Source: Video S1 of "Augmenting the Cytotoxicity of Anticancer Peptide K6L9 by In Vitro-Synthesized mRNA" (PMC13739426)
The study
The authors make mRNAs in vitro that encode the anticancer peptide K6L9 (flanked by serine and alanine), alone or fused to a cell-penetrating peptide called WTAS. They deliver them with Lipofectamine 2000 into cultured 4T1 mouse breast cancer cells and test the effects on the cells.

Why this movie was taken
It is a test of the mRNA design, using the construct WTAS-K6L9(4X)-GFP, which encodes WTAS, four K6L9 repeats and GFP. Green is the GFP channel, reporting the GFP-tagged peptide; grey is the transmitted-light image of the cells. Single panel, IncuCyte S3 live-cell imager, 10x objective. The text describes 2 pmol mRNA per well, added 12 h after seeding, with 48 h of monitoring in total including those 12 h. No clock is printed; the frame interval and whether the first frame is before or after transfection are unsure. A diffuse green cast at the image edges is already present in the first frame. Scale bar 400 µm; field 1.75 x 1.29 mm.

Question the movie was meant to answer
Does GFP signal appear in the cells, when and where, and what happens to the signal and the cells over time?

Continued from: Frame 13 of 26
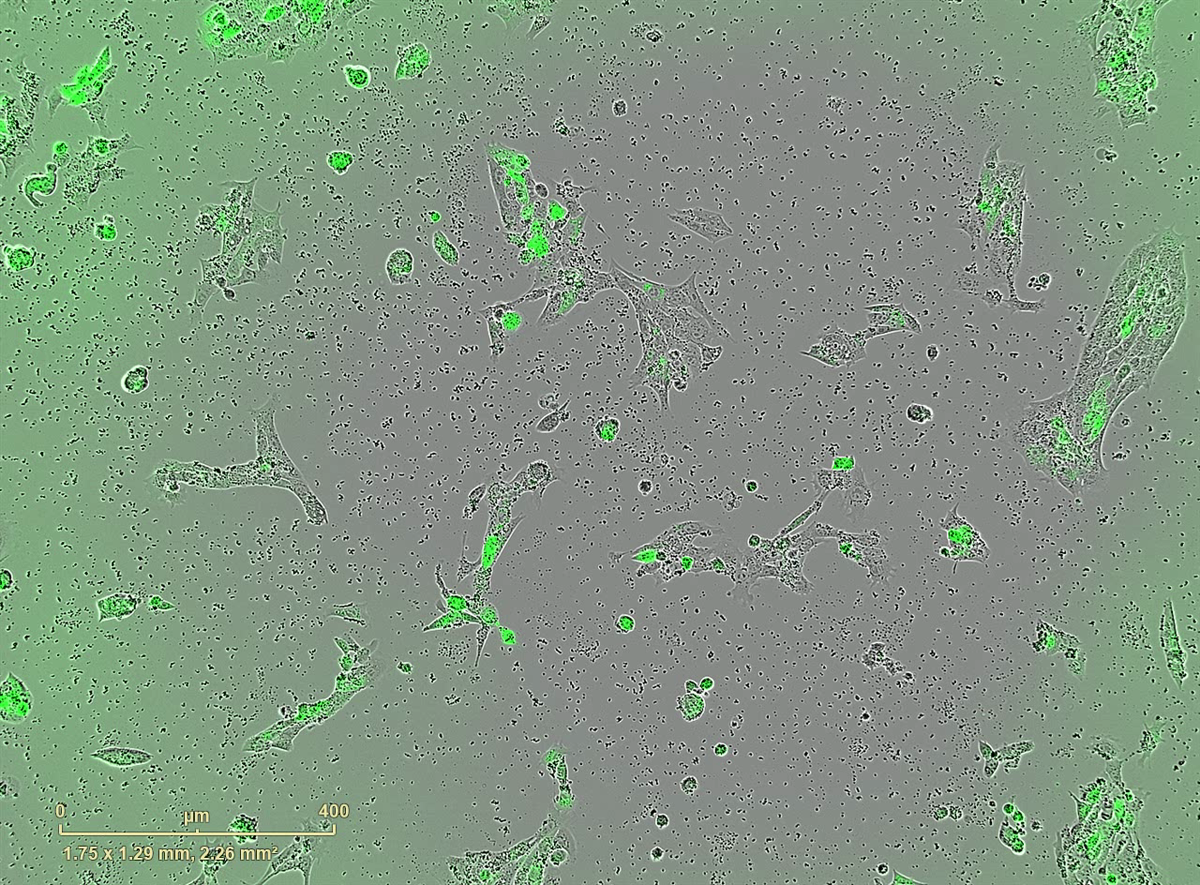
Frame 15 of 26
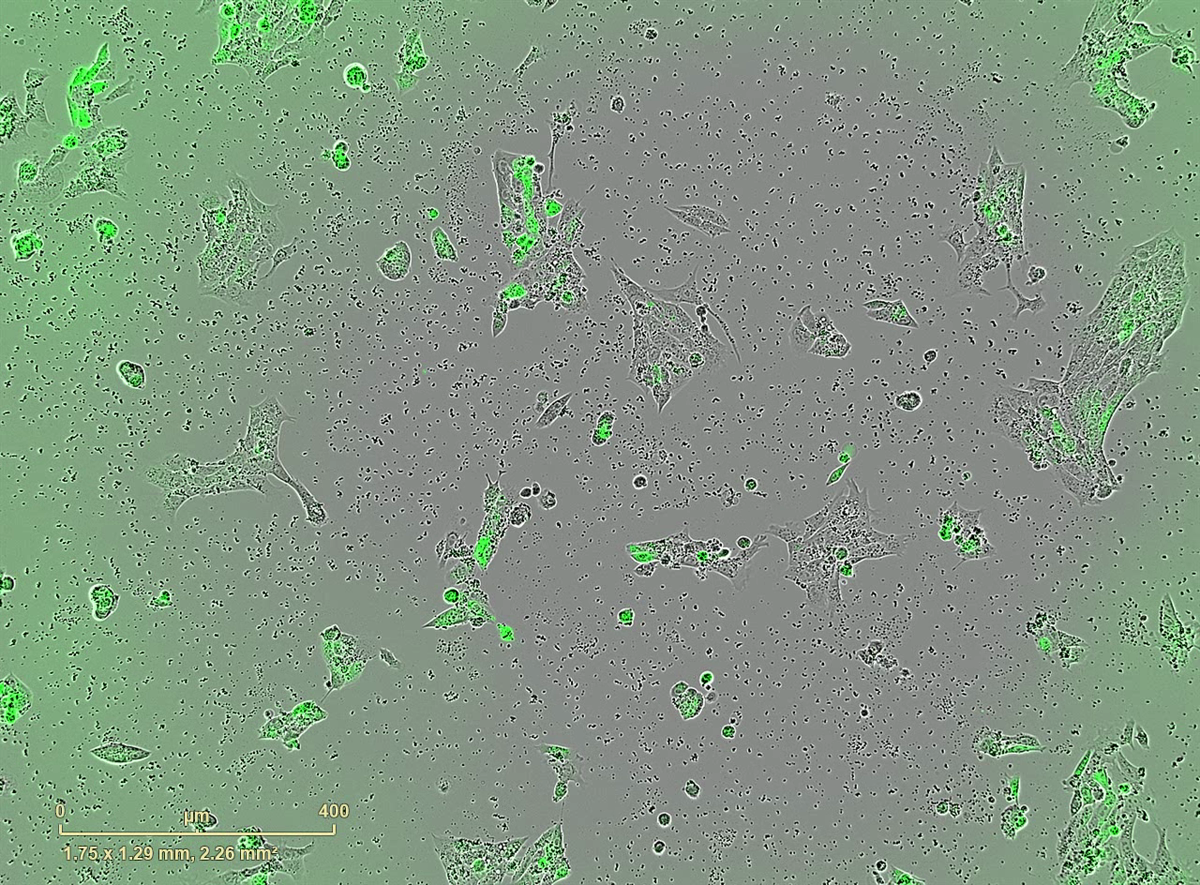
Fusion protein has begun to decline across the 4T1 cells, and some expressers now show ballooning membranes. Bright GFP falls by about a seventh from frame 13, although most expressers remain visible. In the upper left, a curled bright cell rounds at frame 14 and pushes out translucent balloons; by frame 15 a single thin-walled balloon hangs beside its still bright body. Above the lower-central strand, a bright pair that was already two bodies at frame 11 parts again: one elongates, while the other shrinks beside a balloon filled with faint GFP. Ballooning of this kind marks necrotic death in other cells [PMC5216131], and added D-K6L9 kills by perforating membranes [PMC4092230], so peptide damage is plausible, but lipid toxicity could look the same.

The strands come apart again, so the joining I described at frame 13 was largely transient. The bridge between the two central islands is gone by frame 14, the lower-left strand pulls into two compact GFP-positive clumps, and the lower-central strand splits, its mostly dark right part spreading into a broad, many-armed island. Weak junctions probably fail under actomyosin tension while substrate adhesion holds.

Damage does not track GFP neatly. The spherical cell on the upper-central island's left arm flattens back, so its rounding was reversible, while dark cells at the top of the strand left of centre round up and separate.

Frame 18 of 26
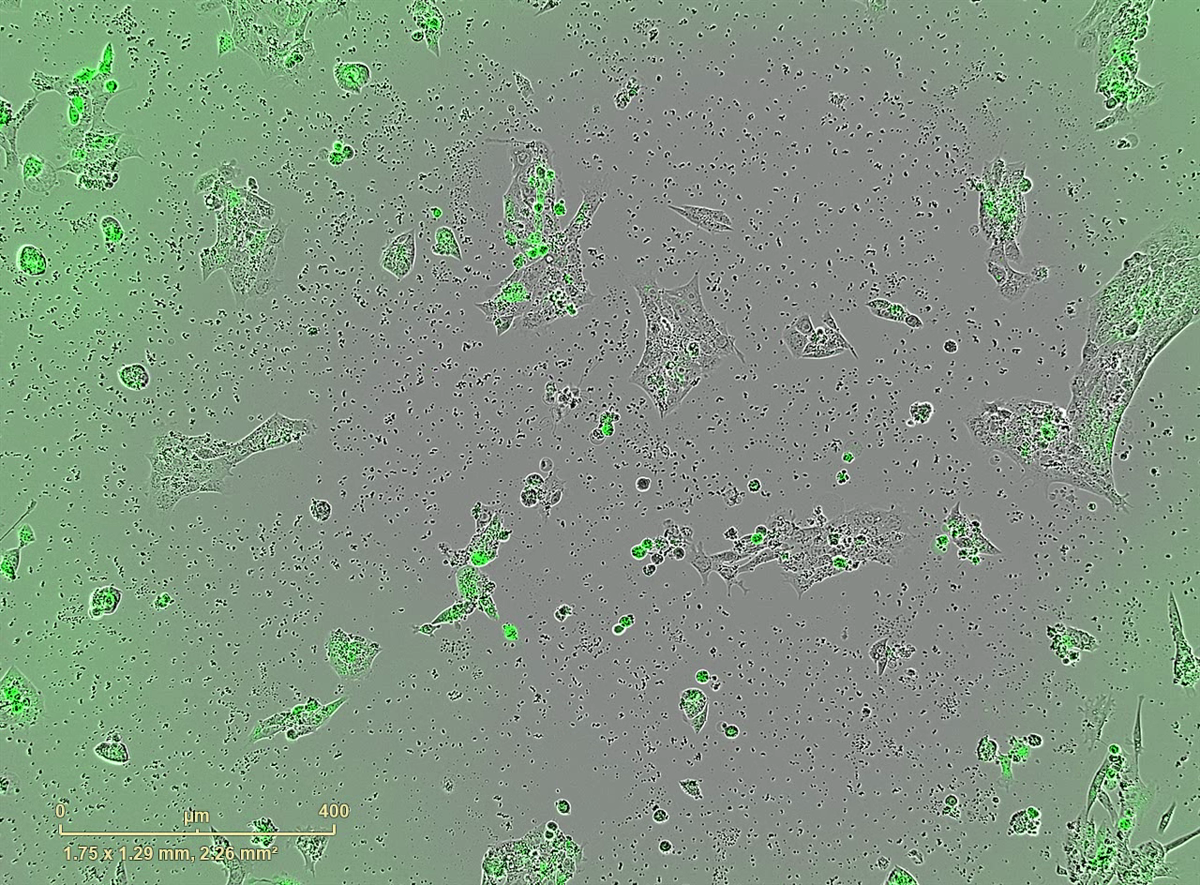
Loss of fusion protein deepens across the GFP-positive 4T1 cells, with bright signal down by nearly a third since frame 15, and several expressers retract or break up. The long bright streak in the upper-central island shrinks to separate rounded spots, and expressers in the top-left islands dim. Declining mRNA, protein turnover, dilution and leakage could all contribute.

Leakage has some direct support above the lower-central strand. The balloon on the bright pair keeps its outline but loses most of its faint GFP, and the elongated partner shrinks abruptly between frames 17 and 18 as the pair's total GFP drops by over a third. By contrast, the ballooned upper-left cell keeps a bright core beside a balloon about 50 µm wide, so membrane damage need not empty a cell at once.

The left end of the lower-central strand rejoins its right part by frame 16, then collapses by frame 18 into a loose group of round, GFP-bearing bodies. In the lower right, a spread positive pair becomes rounded cells beside a diffuse GFP patch, perhaps a thin remnant or leaking cell.

The large right-hand sheet argues the other way: it loses about half its bright GFP yet stays taut and attached, so thinning, dilution or turnover can lower GFP without visible cell loss. Harm in expressers is plausible, but without a control, lipid toxicity remains possible.

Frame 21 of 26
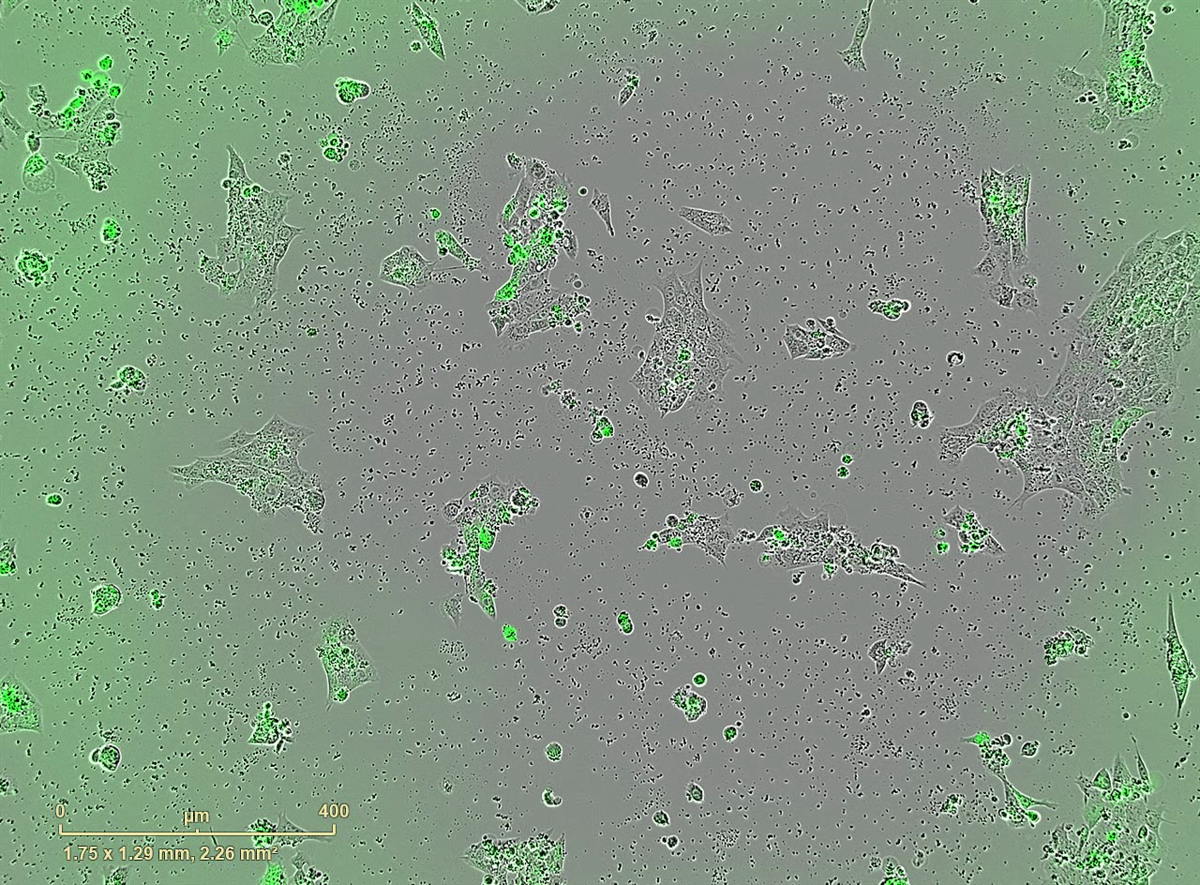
GFP-bearing 4T1 cells are retracting and becoming granular in several places, but retraction is not always terminal. The loose group left of the lower-central strand, which I described as collapsed, re-spreads and rejoins the strand by frame 20 before parting again, so its adhesion machinery was still working. In contrast, the positive spindle in the lower left holds until frame 19, then shortens into a knot of round bodies. A leg of the strand left of centre rounds up and becomes a granular clump, and a smooth bright cell near the left edge turns lumpy. These changes suggest blebbing or early death, yet GFP persists, so membranes are not all grossly ruptured.

Ballooning is not confined to bright cells: a thin-walled, GFP-free balloon stands on the edge of the mostly dark right part of the lower-central strand, which also contracts and roughens. Its owner may have lost its fusion protein or never made much, so damage still cannot be tied to peptide level alone. The ballooned upper-left cell hardly changes and keeps its bright core, as a dead or arrested cell might.

Other cells stay motile: two positive cells beside the upper-central island extend toward each other, and the large right-hand sheet loosens its taut edge and spreads lobes.

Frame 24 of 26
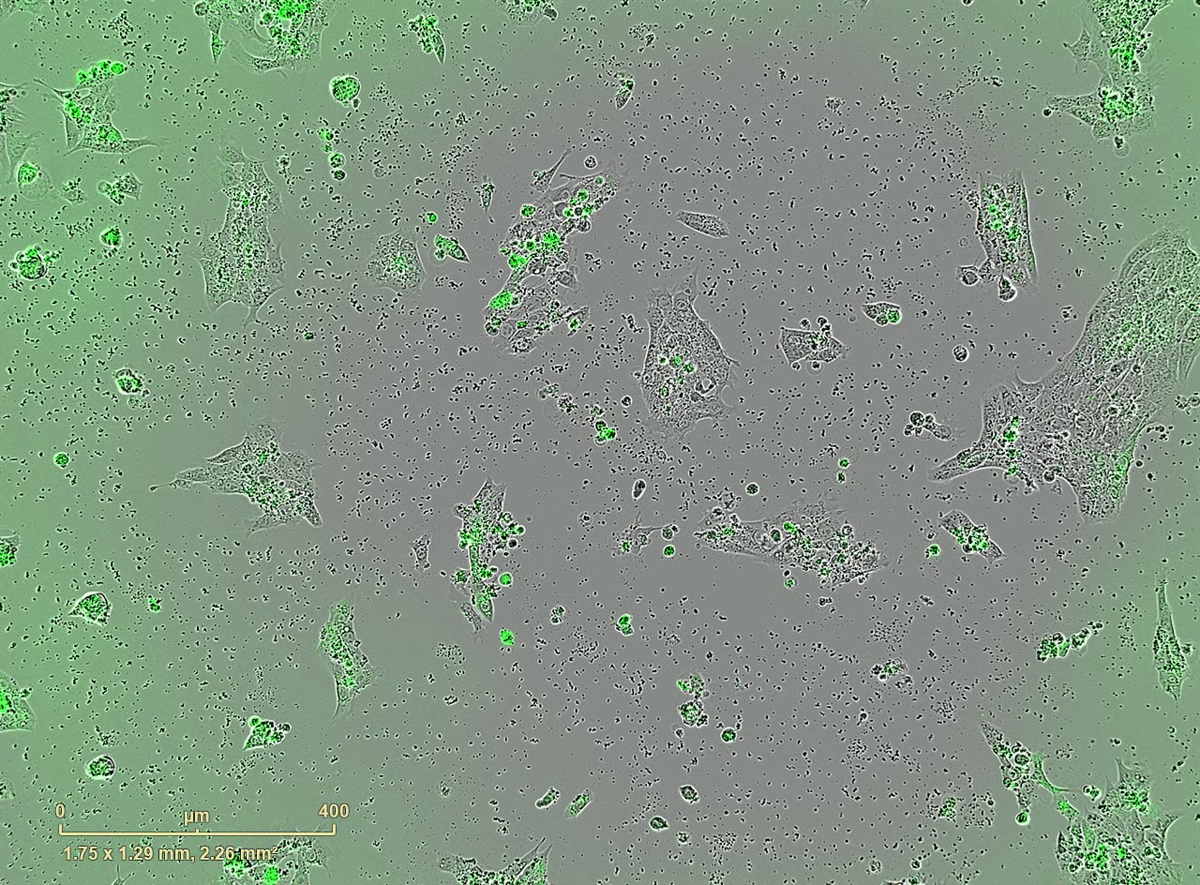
Fusion protein persists in many 4T1 cells, but several expressers are losing their spread form as the culture becomes a mix of mobile islands and rounded bodies. In the strand left of centre, a smooth bright cell body is intact at frame 22. By frame 23 it has given way to dimmer, granular spots as the strand contracts to a thin tether. The strand re-extends by frame 24 with round bodies along its side, including a smooth GFP-filled sphere, so survivors probably pull it out again while damaged cells detach. Expressers in the upper-central island also become more rounded and separate. This fits blebbing or early death. The thin-walled balloon on the lower-central strand is still there at frame 23 and gone by frame 24, through rupture or detachment.

The lower-central strand rejoins at frame 22, then its left tip breaks off, leaving round GFP-bearing bodies beside a small spread remnant.

Harm is still uneven. The spindle near the right edge broadens and its bright GFP halves between frames 21 and 22, with a faint balloon at its side, yet it stays attached; leakage or flattening could explain the loss. A bright cell bridges toward the lower-right island. The large right-hand sheet and the dim right-hand central island remain spread, although both held brighter expressers earlier, so expression alone does not doom an island.

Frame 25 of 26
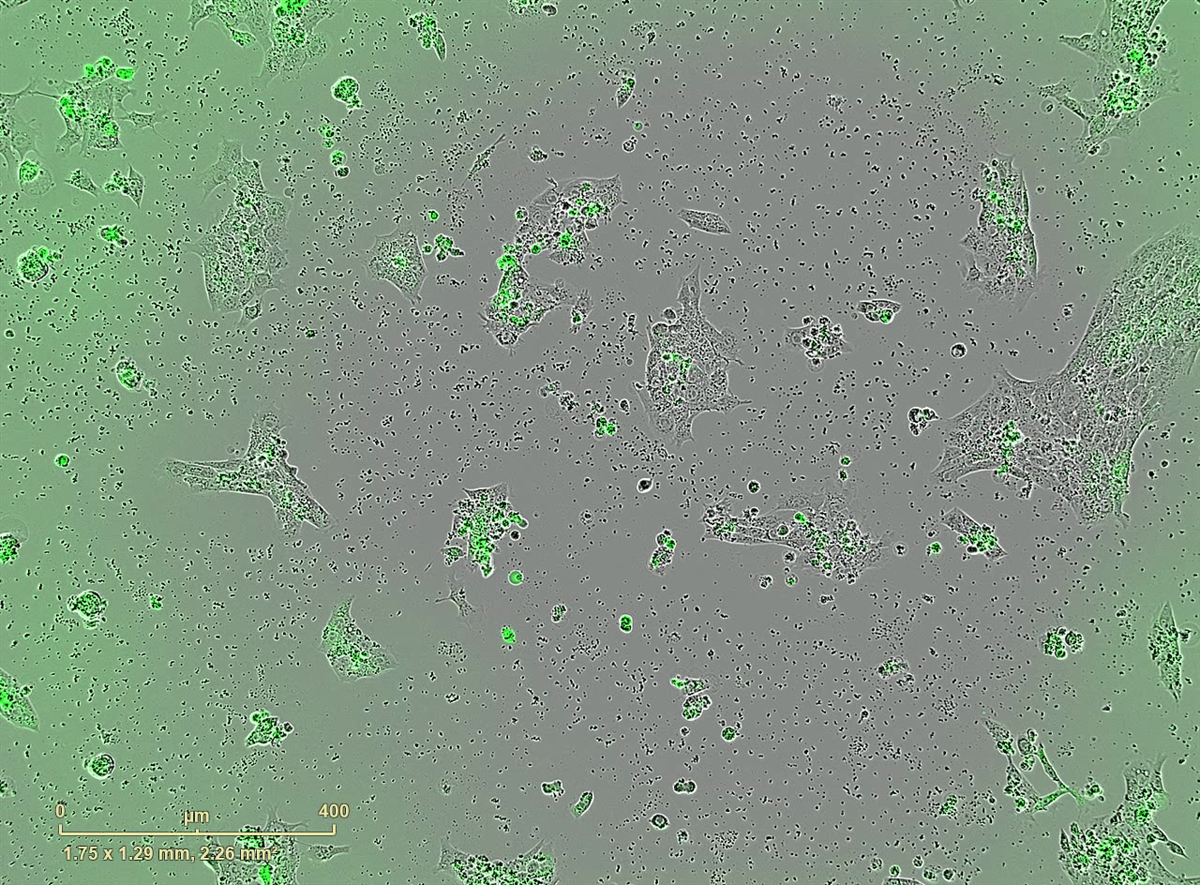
The 4T1 culture keeps diverging: some GFP-bearing cells round up and fragment while other islands spread again. The strand left of centre pulls in its lower leg and becomes a compact, granular, GFP-positive clump, leaving a small, nearly dark star-shaped cell attached below. Nearby, the positive spindle beside the upper-central island becomes a knot of round lobes, and the remnant from the lower-central strand's broken tip rounds up. Contractile retraction with blebbing, possibly early apoptosis, would explain these changes. Lobes and isolated round bodies still hold GFP, arguing against rapid, complete rupture.

Expression does not prevent recovery, however: the lower-left positive island broadens into a fan, and the upper-central island's bright lower part extends fine protrusions. Conversely, a mostly dark angular group right of the central islands collapses into round bodies, so harm still cannot be assigned to the peptide alone. The large right-hand sheet stays spread.

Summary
4T1 cells turned delivered mRNA into a GFP-tagged peptide in a staggered wave, which later faded unevenly while some cells ballooned or fragmented. Hours cannot be assigned because the frame interval is unknown, and frame 26 repeats frame 25. Known lipofection biology explains the route: endocytosis, rare endosomal escape, then cytosolic translation without nuclear entry. In single-cell work with mRNA lipoplexes, GFP onset averages about 3 h and varies widely between cells [PMC4169511].

Islands were dark in frame 1. Fine particles, probably lipid complexes, more than doubled by frame 2, before GFP rose. Roughly ten cells were positive by frame 3, about two dozen by frame 4 and fifty or more by frame 6. Bright signal reached a plateau at frames 9–13. Dark and bright neighbours suggest unequal delivery.

Bright signal then fell from frame 14 to about half the plateau by frame 25, probably through mRNA decay, protein turnover, dilution or leakage. Membrane balloons appeared on expressers from frame 14. Expressers kept migrating and some rounded cells re-spread, but from frame 18 onward more retracted into granular clumps. The right-hand sheet, formed by fusion of two islands by frame 6, lost most of its bright GFP yet kept spreading.

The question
Yes, GFP appears in the cells. It starts at frames 3–4 in scattered single cells and spreads within islands by frames 6–8. It fills many cell bodies at frames 7–13, then becomes dimmer and more broken up, yet remains in many cells at frame 25. The design therefore supports translation, and the movie answers this part clearly, although GFP alone does not prove that the fusion stays intact.

The effect on cells is only partly answered. Ballooning, retraction and granularity follow expression, and added D-K6L9 is known to cause necrosis by perforating membranes [PMC4092230]. But dark cells also balloon or collapse and some expressers recover. Without lipid-only or GFP-only controls and a death marker, peptide killing is not shown.

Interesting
1. Some cells push out thin-walled balloons: an upper-left expresser (about 50 µm wide, frames 14–25), one of the bright pair above the lower-central strand (from frame 14), and a GFP-free one on that strand (frames 18–23). The pair's balloon loses GFP while its outline remains, which suggests leakage. Ballooning is fairly certain; its cause is not. It also marks secondary necrosis in other cells [PMC5216131]. Propidium iodide with a caspase-3/7 dye, beside GFP-only and inactive-peptide mRNA, would separate direct lysis from late apoptosis.

2. The right-hand sheet held bright expressers at frames 7–13, then lost over four-fifths of its bright GFP by frame 25 while spreading. Flattening, division or protein turnover could dim surviving expressers, or dark cells could overgrow them. Confidence is good for the dimming and low for its cause. Tracking with a nuclear marker would tell. GFP elsewhere shifts from filling cell bodies to small spots and lobes, partly because granular cells break up the overlaid signal; confocal imaging with LAMP1 and LC3 would test aggregation or vesicular capture.

3. A round GFP-bearing body below the strand left of centre stays within a few micrometres from about frame 7 to frame 25, losing only about a third of its signal after frame 9. It may be arrested, or dead with GFP trapped inside, so GFP need not report viability. Its identity is fairly sure and its state unknown. Propidium iodide and TMRM during closer-interval imaging would tell.

